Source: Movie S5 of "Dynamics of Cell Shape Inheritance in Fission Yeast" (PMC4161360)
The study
The authors follow cells of the rod-shaped fission yeast Schizosaccharomyces pombe over several generations. They compare wild-type with sixteen gene deletion mutants chosen because their cells often fail to grow axially straight. Each cell is scored as straight or curved after birth and before septation.

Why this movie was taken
It is an example lineage from one of these mutants, mss116Δ, which lacks a predicted mitochondrial RNA helicase. It starts from a single cell. Cells are stuck to a lectin-coated glass-bottom plate under rich medium with low-melting agarose, which keeps them growing as a flat layer in focus, at 30°C. Single panel, transmitted light, greyscale, no fluorescent marker. Each frame is a maximal intensity projection of the 2 equatorial µm of a Z-stack (0.5 µm steps), after image registration. There are 53 frames, one every 10 min, from 0 to 520 min; the time is printed at top left. Scale bar 10 µm. Neighbouring cells can also be in view.

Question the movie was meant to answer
How do the shapes of a cell and its descendants compare as they grow and divide over successive generations?

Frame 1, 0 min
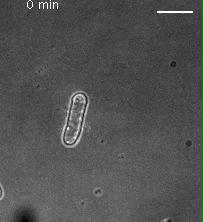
A fission yeast cell is a walled cylinder under turgor that lengthens only at its tips, so its shape depends on where new wall is laid down. From other work, microtubules running along the long axis carry Tea1 and Tea4 to the cell ends, where polarity factors such as Cdc42 direct actin cables, exocytosis and glucan synthesis. A cell elongates at a near-constant width, stops growing at mitosis, then builds a septum across its middle and splits. Each daughter inherits old side wall and one new end made from the septum, so a bend can be passed on as well as newly made. In mss116Δ the missing protein is a predicted mitochondrial RNA helicase, so any effect on straightness is probably indirect, perhaps through energy supply to the growth machinery. The lineage will test whether bends persist, get corrected or arise afresh.

The founder is a single, isolated rod about 14 µm long and 4 µm wide, with smooth rounded ends and no septum. That is near the usual wild-type division length, so it is probably late in G2 or already in mitosis, though a single frame cannot show whether it is still growing. It is nearly straight, with only a slight bend toward one end, and no neighbour presses on it.

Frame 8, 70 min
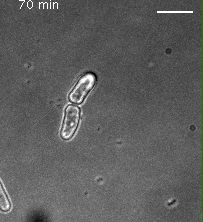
The founder completed division, which confirms that it was already in mitosis at the start. A septum crosses its midpoint by 10 min, and the daughters part between 20 and 30 min, when the end-to-end length jumps by about 2 µm. From other work, the actomyosin ring guides assembly of this glucan wall; glucanases then erode the wall around the septum, and turgor helps finish the split (PMC8471060). Turgor probably bulges the freed septal faces outward, giving each daughter the rounded new end seen here.

The sisters stay in contact but no longer share an axis: between 40 and 70 min the upper one swings to roughly 20° from its sister. This is a hinge between cells, not a bend within one. The founder's bend lay toward its lower end and is inherited unequally: the upper daughter is close to straight, while the lower one is born with about 7° of curvature, which reaches about 12° by 70 min.

The lower daughter has lengthened from about 9 to 10 µm, so growth has resumed. From other work, the old end restarts first (PMC4737401). The upper daughter's apparent lengthening is less certain, because its far end was tilted out of focus and has partly settled.

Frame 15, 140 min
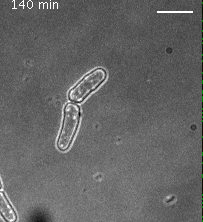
Both daughters are in interphase tip growth, and the lower one is elongating almost entirely from its old end. A notch in its own side wall stays 2–2.5 µm from the end facing its sister, while the wall beyond the notch lengthens by about 3 µm from 90 min on, bringing the cell to 14 µm. The new end has therefore added little wall. In wild type it usually joins in during G2, but contact with the sister or the mutation could delay that; this movie cannot tell which.

The lower cell keeps its inherited bend, steady at 12–14° from 70 min on. The older wall holds it while the growing tip extends along the distal axis, so growth is now neither amplifying nor correcting it.

The upper daughter reaches about 12 µm, part of that from settling flat, and pivots to about 35° from its sister, mostly by 120 min. It stays nearly straight, with a small step in its side wall that is probably an old division scar and stays about 6 µm from its new end, so it too is growing at the old end. Neither daughter has a septum.

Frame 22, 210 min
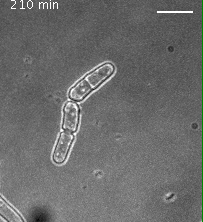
Both sisters reach their next division, the lower one about 20 min ahead. The lower cell lengthens to about 16 µm, and growth then nearly stops as a septum appears between 180 and 190 min; its daughters part between 200 and 210 min. Their end-to-end length jumps by about 2 µm at that step, as expected when turgor bulges the freed septal faces. The upper cell reaches about 15 µm and has a complete septum by 210 min, at the step in its side wall.

Both cells grew mostly from the old end: the lower cell's notch and the upper cell's step stay at fixed distances from the ends where the sisters meet.

The septum cuts the lower cell near its middle, and its daughters now meet at about 15–20°. The outer one is straight, but the one next to the upper cell keeps about 7° of curvature. Division has thus split the curvature between a joint and one daughter, without new growth correcting it.

Successive septa are 180 min apart in the lower branch and 200 min in the upper, against roughly 130–150 min between first separations in the paper's wild-type movie. Impaired mitochondria could explain this, but so could differences between single lineages.

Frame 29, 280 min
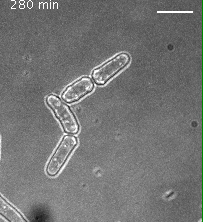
The lineage now has four cells in interphase tip growth, and one is becoming more curved as it grows. The upper pair separated between 220 and 230 min, about 20 min after the lower pair, and no cell has a new septum.

The middle cell, the lower pair's member nearer the upper pair, lengthens from about 9 to 13 µm. A notch in its side wall stays 5–6 µm from its newest end, so most wall was added at its old end. That end barely grew in the last cycle, so old-end-first growth fits. The tip slides past the neighbour's end and veers away, and the cell's bend rises from the 7° it inherited to about 13°, in the same direction. The wall on the contact side turns by nearly 20° while the free side stays near 6°, which fits local deflection of the growth zone by the neighbour; a polarity defect is not required.

Its sister grows similarly yet stays straight. The hinge between them folds to about 65°, probably because growth against neighbours buckles the chain. In the upper pair, the free-ended outer cell elongates faster than its inner sister, which touches neighbours at both ends.

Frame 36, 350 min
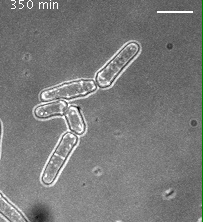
The middle cell has divided, and the cut again turns its bend into an angle between two daughters. Its septum forms between 320 and 330 min, close to the bend. Between 340 and 350 min the daughters part and snap from roughly 15° to about 80°, while each remains nearly straight. They still touch on the inner side of the fold, so the outer wall probably tore first and turgor, bulging the new ends, swung the pair about that remaining hinge.

Its straight sister reaches about 16 µm and septates near its middle by 350 min. These cycles last about 140–160 min between septa against 180 min before. Adaptation to mounting is one possible reason, although the paper's wild-type movie shows no such slow first cycle.

In the upper pair, neither cell has a clear septum. The inner cell gains about 6 µm to the outer's 4, so its earlier lag was temporary and contact did not block growth. Its old-end tip slides along its neighbour and narrows from about 4 to 3 µm, yet the cell's axis stays straight. Contact here goes with a tapered tip rather than a bend, perhaps because the neighbour restricts the growth zone.

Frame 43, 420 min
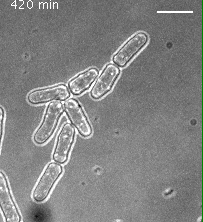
All three remaining third-generation cells complete division, so the lineage now has eight interphase cells. Daughters of the middle cell's straight sister part by 370 min; the upper outer cell septates by 360 and its inner sister by 380 min, with daughters parting about 10–20 min later. These upper cycles last roughly 150 and 170 min, again shorter than the first.

The middle cell's daughters keep folding, from about 80° to 125° by 370 min, then hold as a V joined at their new ends. Turgor on the freed septal faces probably drives this fast phase. One daughter gains about 3 µm with only its free old end advancing over the glass, which fits old-end growth, though no wall landmark confirms it.

Its sister, still straight at 390 min, also lengthens and develops a bend of about 11° by 420 min although its growing tip is free, so tip deflection by a neighbour is unlikely here; misplaced growth is possible but unproven. The inner upper cell's daughters part at about 20–25°. One of them lies against the outer cell's inner daughter, whose side-wall step stays about 6 µm from its new end as the old end grows past, mostly a rearrangement between nearly straight cells.

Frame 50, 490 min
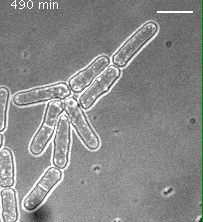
The fourth-generation cells are reaching division, and a septum is again about to turn a bend into an angle between daughters. The bent half of the V almost stops lengthening by about 460 min, at 16 µm, consistent with mitotic growth arrest. Its septum appears between 480 and 490 min, at mid-cell and close to its bend of about 12–14°. That bend changed little after 420 min, so it persisted rather than being corrected. The outermost lower cell, straight and only about 14 µm long, septates by 480 min. Their cycles last about 160 and 130 min, so division is not synchronized even among these cousins.

The other six cells are still growing, to 13–16 µm, with no clear septum. The outermost lower cell's sister extends its old-end tip into the V without prying it open. Instead, this cell swings and the hinge with its sister folds from about 10° to 30°, probably because the tip is confined; the tip also tapers as it enters. Two upper cells slide alongside each other and stay nearly straight, so contact need not bend a growing cell.

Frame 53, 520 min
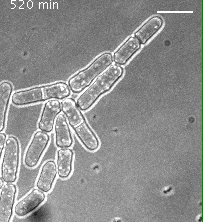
The fourth-generation cells divide in quick succession: six of eight now have a septum or have split, and only the two cells lying side by side in the upper group are still lengthening without one. The outermost lower cell parts by 500 min. The bent half of the V parts by 510 min, and its daughters meet at only about 5–10°, slightly offset and each nearly straight, so little of the mother's bend remains at the joint. The middle cell's snap to about 80° is therefore not inevitable at fission; how evenly the outer wall tears probably matters. The straight uppermost cell yields collinear daughters by 520 min. The V's other half septates about 20–30 min after its sister.

The cell wedged in the V septates by 500 and parts by 520 min. Its end-to-end length jumps about 2 µm, and with the inner tip held, the outer daughter is pushed past its neighbour. The inner daughter keeps a tapered tip, probably shaped by confinement.

Across this lineage, bends mostly persist through growth and become angles between straighter daughters, while some arise anew or deepen. In the paper's wild-type movie the cells measured stay within about 7°, but one lineage each cannot assign bending to mss116Δ.

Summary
A fission yeast cell is a turgid walled rod that lengthens at its tips, so new wall sets its direction while older side wall preserves earlier shape. The nearly straight founder has a septum by 10 min and two daughters by 30 min. These grow mainly from their old ends to about 15–16 µm and divide at 180–230 min. The four third-generation cells divide at 320–400 min, giving eight. By 520 min, six of those eight have a septum or have split. Time between successive septa falls from 180–200 min to roughly 130–170 min; the paper's wild-type movie shows no such slow first cycle. Width stays near 3.5–4 µm, except at tips narrowed against neighbours.

Bends mostly persist during growth, and mid-cell septation turns them into angles between straighter daughters. Separation, probably driven by turgor bulging the new ends, also rearranges the cells: the middle cell's daughters snap to about 80° by 350 min and fold to about 125° by 370 min. Crowding then makes cells slide, swing and fold at their junctions; wild-type cells in the paper's control movie also fold and slide.

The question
The movie answers this partly. It clearly shows that shape is neither fixed along the lineage nor steadily worse. The founder's slight bend passes to one daughter, which reaches about 12° by 70 min and holds it. Of that cell's two daughters, the middle cell keeps about 7° and bends to about 13° (280 min) while its sister stays straight. After division, the middle cell's daughters are each nearly straight (350 min). One then develops an 11–14° bend although its growing tip is free (420 min), and its daughters are again nearly straight by 520 min. Curvature is therefore partly inherited and partly made between birth and septation, and division often hides it. Cells measured in the paper's wild-type movie stay within about 7°, which fits more bending here, but one lineage of each cannot show that losing mss116 is the cause; that needs many lineages of both strains.

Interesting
Daughters fold very differently at separation: about 80° at 350 min, 5–10° by 510 min, and collinear by 520 min. Uneven tearing of the outer wall could explain this. The folding is certain, the cause a guess. Fast imaging of labelled glucanases and wall, with turgor lowered osmotically, would test it.

Old ends dominate growth in the cells whose side walls carry a notch or step (140, 210, 280 and 420 min), suggesting late or weak new-end growth. I am fairly confident of the pattern in these few cells, but contact with the sister could cause it as well as the mutation. Pulse-labelling walls with fluorescent lectin and tracking active Cdc42 in isolated mutant and wild-type cells would separate these.

Tips growing against neighbours taper: the inner upper cell narrows from about 4 to 3 µm (350 min), and the cell wedged in the V leaves an inner daughter with a tapered tip (520 min). Confinement may narrow the growth zone. The taper is visible, but the cause is only plausible from two cases. Growing cells in tapered microchannels, then releasing them, would show whether tip width recovers.

